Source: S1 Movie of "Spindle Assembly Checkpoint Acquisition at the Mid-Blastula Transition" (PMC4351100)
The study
The authors ask whether and when early zebrafish embryos can delay mitosis after microtubules are disrupted, and test what could control this (zygotic transcription, Chk1 activity and cell cycle length, nuclear-to-cytoplasmic ratio, or a timer). They measure mitosis in live embryos with and without the microtubule drug nocodazole.

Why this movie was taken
It is the untreated control (no nocodazole) for the pre-mid-blastula-transition experiment. A Tuebingen long fin embryo was injected at the 1-cell stage with Alexa 647-Histone H1 protein (chromatin marker) and PCNA-GFP protein. Only the Histone H1 channel is shown here, in greyscale, as a single panel; PCNA-GFP is in a separate movie. Embryos for this experiment were imaged from about 2.5 to 3 hours post fertilization, 20x objective, one z-series of 10 images (10 µm apart) per minute, shown as maximum projections. The printed clock runs from -00:08 to 00:30, read as minutes from the 1 min interval; what time zero marks is not stated. No scale bar in the frames.

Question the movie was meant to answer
How do the labelled chromatin and nuclei change over time in an untreated embryo at this stage, and with what timing?

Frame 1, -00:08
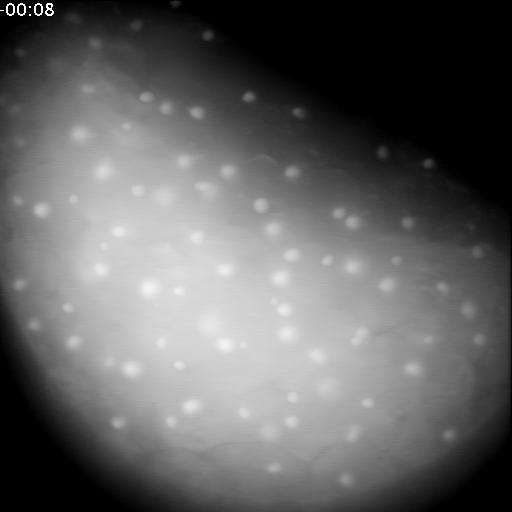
This is the blastoderm of a zebrafish embryo in its rapid cleavage phase, a mound of large blastomeres sitting on the yolk. At this stage the cells are known to run on maternal mRNA and protein, alternating S phase and mitosis with almost no gap phases, roughly every 15 minutes and nearly in step, until cycles lengthen at the mid-blastula transition. The injected Histone H1 binds DNA, so it reports nuclear shape in interphase and chromosome packing and separation in mitosis. The surplus probably stays in the cytoplasm, contributing to the haze between nuclei, which is brightest where the cell mound is thick. Without nocodazole, spindles should assemble normally, so this embryo sets the normal length of mitosis against which any checkpoint delay can be judged.

At present most blastomeres appear to be in interphase: their chromatin forms single, smooth, rounded nuclei, widely spaced as expected for large cells, with no clear metaphase plates or parallel anaphase pairs. Some nuclei are smaller and more compact, which could mean they are slightly out of phase, although differences in depth and focus also alter apparent size. A few lie close together, possibly recent sisters or just cells overlapping in the projection.

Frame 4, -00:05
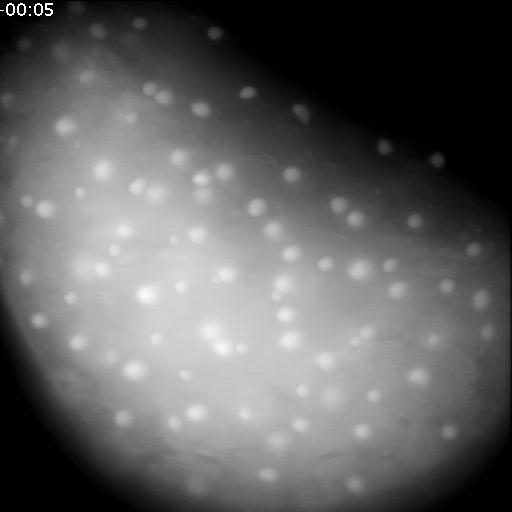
The blastomeres are moving through interphase and their nuclei are swelling. Histone H1 shows most nuclei becoming larger, rounder and more evenly filled over these three minutes, with no chromosome plates or separating anaphase sets. Several of the small, compact nuclei grow too, which supports the idea that some cells are slightly behind their neighbours, as if they left the last mitosis later. The field at -00:08 was therefore probably early interphase.

In cleaving embryos generally, nuclei expand as the new envelope imports protein from the maternal stockpile and chromatin decondenses for a very short S phase. That probably drives the growth here, though this channel cannot show replication. The cytoplasmic haze weakens a little around the nuclei, which would fit H1 import, but bleaching or a change in depth could do the same. One nucleus at the blastoderm edge stretches into a teardrop, without condensing or dividing.

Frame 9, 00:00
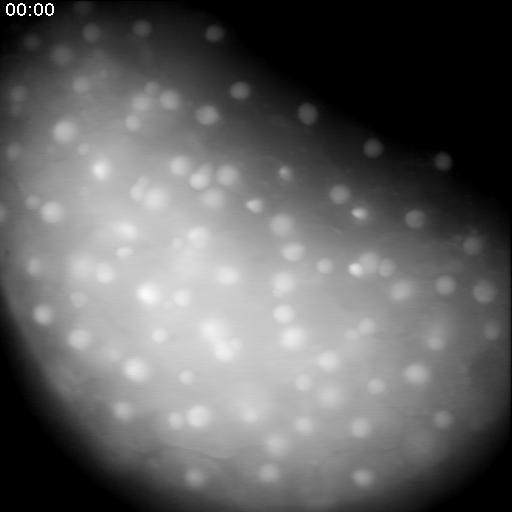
The first blastomeres are entering mitosis while most of their neighbours finish interphase. Nuclei swell until about -00:02. One then collapses within a minute into a small, intense Histone H1 mass, and by 00:00 at least three more in the same neighbourhood have done so. The H1 brightens because chromatin is being packed into less space, and the faint haze left beside some masses is probably soluble nuclear H1 spreading as the envelope breaks down. In cleaving embryos, Cdk1-cyclin B drives this switch, and its abruptness fits a cycle with almost no G2. No anaphase has appeared yet.

The clustered, staggered entries suggest the start of a mitotic wave, which in zebrafish usually spreads outward from the animal pole, though four cells cannot show its direction. Time zero may mark this onset. The marginal teardrop nucleus has rounded up, so its shape was probably a stage of nuclear reassembly and expansion.

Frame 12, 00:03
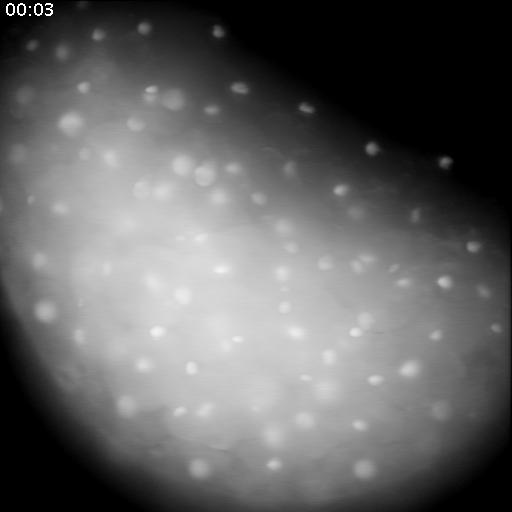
Mitotic entry now sweeps through most of the blastoderm, taking about three minutes to go from a few cells to the majority. Each nucleus switches abruptly: Histone H1 stays in a large disc, then collapses into a small, compact mass within about a minute. Several nuclei at the upper margin turn mottled just before collapsing, the best sign yet of chromosomes condensing inside a nucleus before its envelope breaks down. Some masses are already short bars, probably chromosomes gathering toward a metaphase plate.

The first cells to enter have lost their intense signal and look softer, but none has split into a clear anaphase pair. Soluble H1 may be dispersing after envelope breakdown, which would fit the brighter, smoother cytoplasmic haze, although a tilted plate or a shift in depth could also dim them.

Large nuclei persist at the lower and left edges but also in an upper interior cluster, so entry is patchier than the simple outward wave suggested earlier.

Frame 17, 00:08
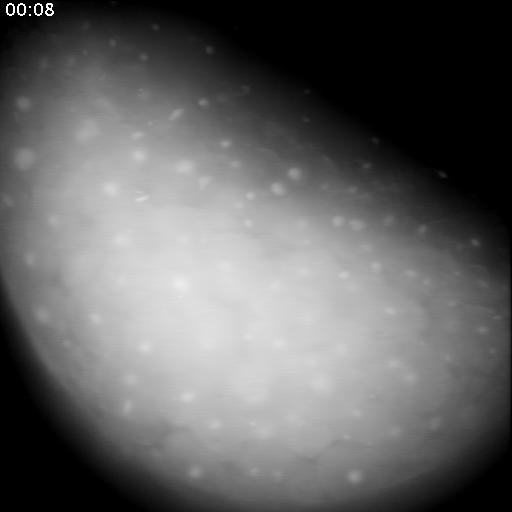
The blastomeres are now finishing mitosis, and the earliest are already rebuilding nuclei. Histone H1 masses in the upper interior split into pairs by 00:04 and move apart as sister chromatids are pulled to opposite poles; by 00:08 one such pair has rounded and swollen, probably as envelopes reform and chromatin decondenses. Cells at the upper margin follow: their chromosomes form thin plates by about 00:06, then separate into pairs at 00:07.

The interval from condensation to separation is four to five minutes in cells that can be followed: the first cell runs from -00:01 to 00:04, an upper-margin cell from 00:03 to 00:07, and a lower-margin cell from 00:03 to 00:08. With working spindles, none stalls obviously at metaphase. Two overlapping interior nuclei collapse together at 00:05 and lie as two thin, parallel bars at 00:08; these look like an anaphase pair, but both masses were already there at collapse, so they are more likely two metaphase plates. Two large lower-margin nuclei condense only at 00:07, and one at the left margin remains in interphase, so some edge cells lag.

Daughter masses look faint, probably because each carries half the DNA and much soluble H1 remains in the cytoplasm.

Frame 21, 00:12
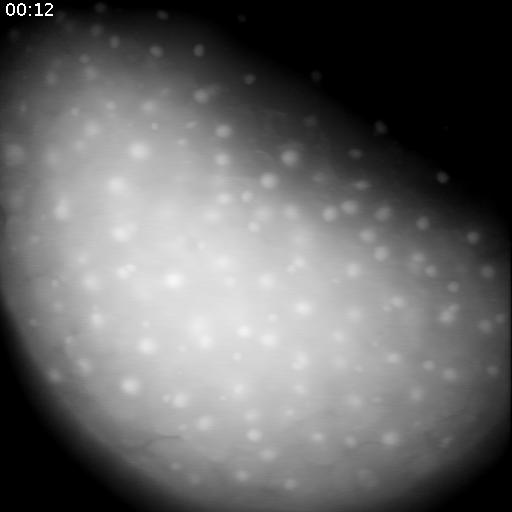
Most of the blastoderm has now left mitosis and is rebuilding nuclei. At 00:08 the Histone H1 masses were small, faint and often barely separable from the haze. By 00:11-00:12 there are many rounded, brighter nuclei, still smaller than those before division. Their growth and contrast probably reflect envelope reassembly, chromatin decondensation and return of soluble H1 to the nucleus. The companion PCNA-GFP channel of the same embryo agrees: nuclei holding PCNA rise from about 28 at 00:08 to about 146 at 00:12.

Exit broadly follows the order of entry: the upper side leads, while many cells toward the lower side rebuild nuclei a minute or two later. A late lower-margin cell that condensed at 00:07 still has one chromatin mass at 00:10 and two by 00:12, so a few late separations fall within this interval. Several nuclei look lobed or doubled; in zebrafish cleavage, chromosomes first form separate karyomeres that fuse, though projected overlap could look similar.

The left-margin nucleus stays large and round, only slightly dimmer by 00:12, and still holds PCNA, so it is simply still in interphase. Across the population, roughly 11-13 minutes separate first condensation from widespread nuclear re-formation. Individual mitoses are shorter: the first cell loses nuclear PCNA at -00:01 and its daughters regain it at 00:06, about seven minutes.

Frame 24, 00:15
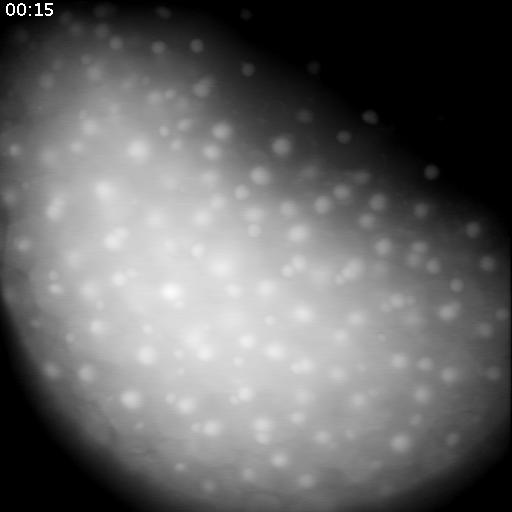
The blastoderm is now almost wholly back in interphase, with new nuclei growing across it. Between 00:12 and 00:15 Histone H1 fills larger, rounder discs, and the two or three small, intense masses left in the upper part of the blastoderm open into small nuclei too, so these cells left mitosis last rather than arresting. Protein import and decondensation probably drive the growth, as before. Several nuclei still touch as unequal pairs without merging, which favours overlap or close sisters over fusing karyomeres.

The large left-margin nucleus goes the other way and enters mitosis alone, about 16 minutes after the first cells: it is still a disc at 00:14 and a small, bright mass at 00:15. A depth shift would not explain this, because in the companion PCNA-GFP channel the same nucleus loses its PCNA in the same minute, as expected at envelope breakdown. It was already a small new nucleus at the start of the movie, so its interphase lasted at least 20 minutes.

Nuclei near the upper margin drift outward while lower ones mostly slide sideways along their margin. Much of this is the cell mound turning by a degree or two, with only a slight spreading of the sheet.

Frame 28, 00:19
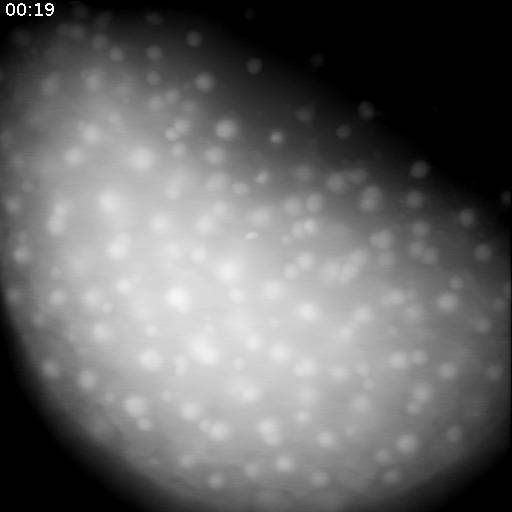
The first blastomeres are entering the next mitosis while the rest finish interphase. Most nuclei swell a little further through 00:17, then by 00:18 at least three in the upper interior and nearby margin collapse into small, intense Histone H1 masses, again within about a minute. By 00:19 one is an oblong bar, probably chromosomes gathering toward a plate, and a neighbour is brightening. No anaphase pair is visible among them yet.

Two of these three nuclei are the daughters of the very first cell to condense last time, at -00:01, and the third descends from a cell that condensed at 00:00. Their cycle therefore lasts 18-19 minutes, about seven from envelope breakdown to nuclear re-formation and about twelve in interphase. The early lead is passed to daughters, as expected if each lineage runs its own Cdk1 clock. The cycle exceeds the usual 15 minutes, which may reflect the lengthening known near the mid-blastula transition, or a cooler stage.

Some nuclei that were separate at 00:15 now overlap, supporting projection overlap over karyomeres. The left-margin cell goes on through mitosis: its chromatin is a clear slanted bar from 00:16 to 00:18, probably a metaphase plate, and is rounder at 00:19. No daughters are resolved yet.

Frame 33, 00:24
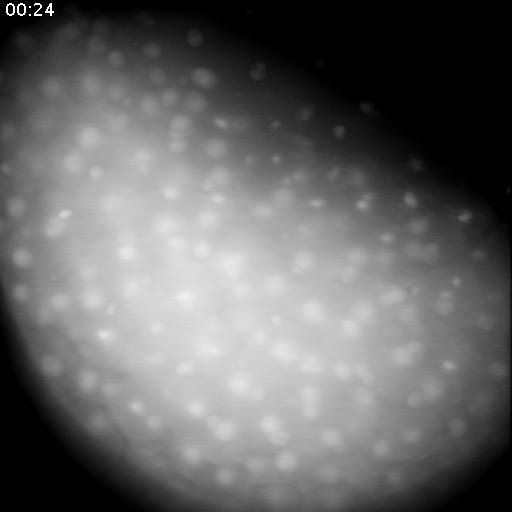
The blastomeres are entering this mitosis less synchronously than the last one. Six minutes after the first entries most nuclei are still large interphase discs: in the companion PCNA-GFP channel only about a quarter have lost nuclear PCNA, against more than three quarters at the same point last time. Individual switches remain abrupt: an enlarged upper-interior nucleus collapses into an intense Histone H1 mass at 00:22 and is a bar by 00:23. Entry already leans to one side. By 00:23-00:24 over 40% of nuclei along the upper right margin have condensed, but only isolated cells at the left and lower left.

Two of the first cells to enter, condensed at 00:18, each resolve into two chromatin sets at 00:22, and these lie well apart as small, round masses by 00:24. Their chromosomes therefore separated in about four minutes, close to the previous division and without an evident metaphase stall. Since mitosis keeps its length, the spread must come mainly from interphase. Near the mid-blastula transition, replication slowing and Chk1 activity are known to lengthen it; uneven lengthening between cells probably causes this loss of synchrony. In fixed zebrafish embryos, synchrony is high until cycle 10 and then drops sharply, with ordered waves in cycles 8-9 giving way to local patterns (PMC13680386), which matches this change.

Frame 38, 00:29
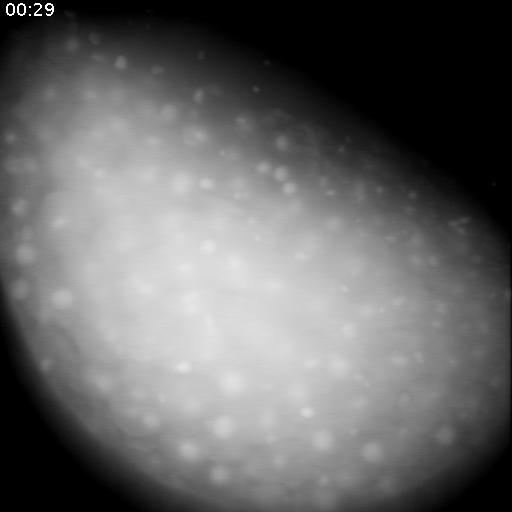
The blastoderm now holds every stage of the cycle at once: new nuclei, separating chromosomes, fresh condensation and late interphase. About half or more of the large Histone H1 discs present at 00:24 have collapsed, and small masses and close pairs are scattered toward the upper right, including two divergent chromatin bars at the right margin, which condensed at 00:24 and began to part at 00:28-00:29. Meanwhile the small masses left by the earliest divisions, in the upper interior, have swollen into a cluster of round nuclei. They regained nuclear PCNA at about 00:25, seven minutes after envelope breakdown, just as in the previous round.

Large interphase nuclei remain mainly along the left and lower margins, with some in the interior, 11 minutes after the first entries, while isolated lower cells are only now condensing into intense masses. The bias toward the upper right has deepened: much the same edge regions lagged last time, and their delay has grown. Cells still move through mitosis without an obvious population-wide arrest and at an unchanged pace, so uneven interphase length best explains the spread. The smoother haze probably includes soluble H1 released at envelope breakdown, which makes faint anaphases hard to count.

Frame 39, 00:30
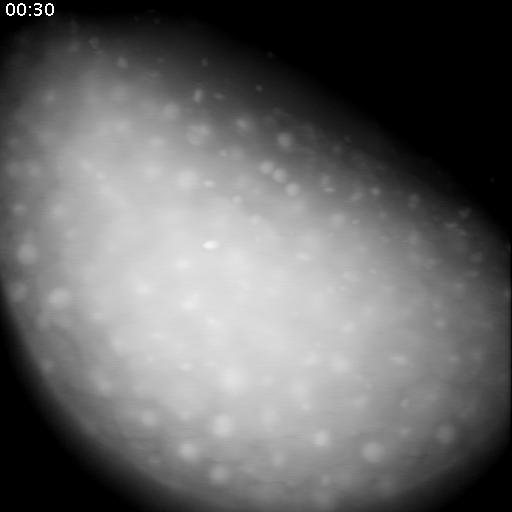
The blastomeres keep moving through mitosis one by one, and the movie ends before the slowest have entered. In this single minute, one upper-interior nucleus collapses from a rounded Histone H1 mass into an intense bar, while a lower-margin nucleus shrinks and loses its nuclear PCNA in the companion channel, so its envelope is breaking down. The two divergent chromatin bars at the right margin move farther apart, as expected of anaphase, and a plate near the left margin that condensed at 00:25 is replaced by two separate masses, five minutes later. A few small masses in the upper interior round up and swell, probably rebuilding nuclei.

Three masses that were intense at 00:29, one in the upper interior and two lower down, are already smaller or dimmer. This brief flash in separate places favours soluble H1 dispersing after envelope breakdown over depth shifts alone.

Several left and lower cells still hold large interphase nuclei 12 minutes after the first entries. Untreated cells thus lose synchrony mainly through interphase, while those that could be followed went from condensation to separation in about four to five minutes.

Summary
Early zebrafish blastomeres divide using maternal supplies. A Cdk1-cyclin B clock is known to alternate brief S phases with mitosis, with almost no gaps. Histone H1 shows nuclei swelling from about -00:08, probably through protein import and decondensation. They then collapse within about a minute as chromosomes condense.

The first cells entered mitosis near 00:00 and just over half had followed by 00:03. Sister chromatids began separating around 00:04, upper-margin cells followed at 00:07 and late lower-margin cells by about 00:12, when more numerous, smaller nuclei had re-formed across most of the blastoderm. Interphase growth then resumed.

The next entries began at about 00:18, led by daughters of the first cells to divide, but this round spread out. Six minutes after first entry about a quarter of nuclei had broken down, against more than three quarters in the first round (counted in the companion PCNA-GFP channel of this embryo). Some left and lower cells remained in interphase at 00:30 while others were separating chromosomes or rebuilding nuclei. Uneven interphase lengthening probably caused this loss of synchrony, as expected near the mid-blastula transition: in fixed zebrafish embryos synchrony drops sharply at cycle 10 (PMC13680386). Replication slowing and Chk1 could produce it, but neither is visible here.

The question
Untreated nuclei swell, condense, align, separate and re-form without an obvious metaphase arrest. In the cells that could be followed, condensation to separation took about four to five minutes in both rounds, within one-minute sampling. In the earliest lineage, envelope breakdown to nuclear re-formation took about seven minutes in both rounds, and mother-to-daughter entry took 19 minutes, leaving about twelve for interphase. The movie answers the sequence and approximate timing clearly: 00:03 shows condensation, 00:04-00:08 most separations that can be seen, 00:12 re-formed nuclei, and 00:18-00:30 the less synchronous second round. On its own it answers mitotic duration only partly, because H1 does not mark envelope breakdown precisely, haze hides faint anaphases, and the last cells are cut off; the PCNA-GFP channel fills in the first of these. It cannot test the checkpoint; that needs the nocodazole comparison.

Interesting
1. Left and lower edge cells lag in both rounds, and more so in the second, while the earliest cells hand their lead to their daughters. Edge-cell interphase may lengthen earlier, perhaps through regional differences in cell size or nuclear-to-cytoplasmic ratio. I am fairly sure of the lag and of the inherited lead in two early lineages, but unsure of the cause and whether the same late lineages lag. Membrane-labelled light-sheet lineage tracking, with and without Chk1 inhibition, would test this.

2. Condensed chromatin flashes brightly in the frame where nuclear PCNA is lost, then falls to roughly half or less of that peak before separation, in all seven cells measured. Soluble H1 may disperse at envelope breakdown, or H1 may loosen from chromosomes; in frog egg extract, metaphase cytoplasm does weaken somatic H1 binding and speeds its exchange (PMC2947519). I am fairly sure of the dimming, since depth shifts would not act alike in every cell, but not of its cause. Fast imaging with a core histone and an envelope marker, plus H1 photobleaching, could distinguish these.

3. One left-margin nucleus stayed in interphase while its neighbours divided, then lost PCNA and condensed at 00:15, formed a plate by 00:16-00:18, and faded by 00:20 with no daughters clearly resolved. Its interphase lasted at least 20 minutes, against about twelve in the leading cells. Its cell may have slowed its cycle a round early, or carry extra DNA. I am confident of the delay and the mitosis, but not of the cause. Tracking its daughters in the PCNA-GFP channel and measuring its DNA content would tell.

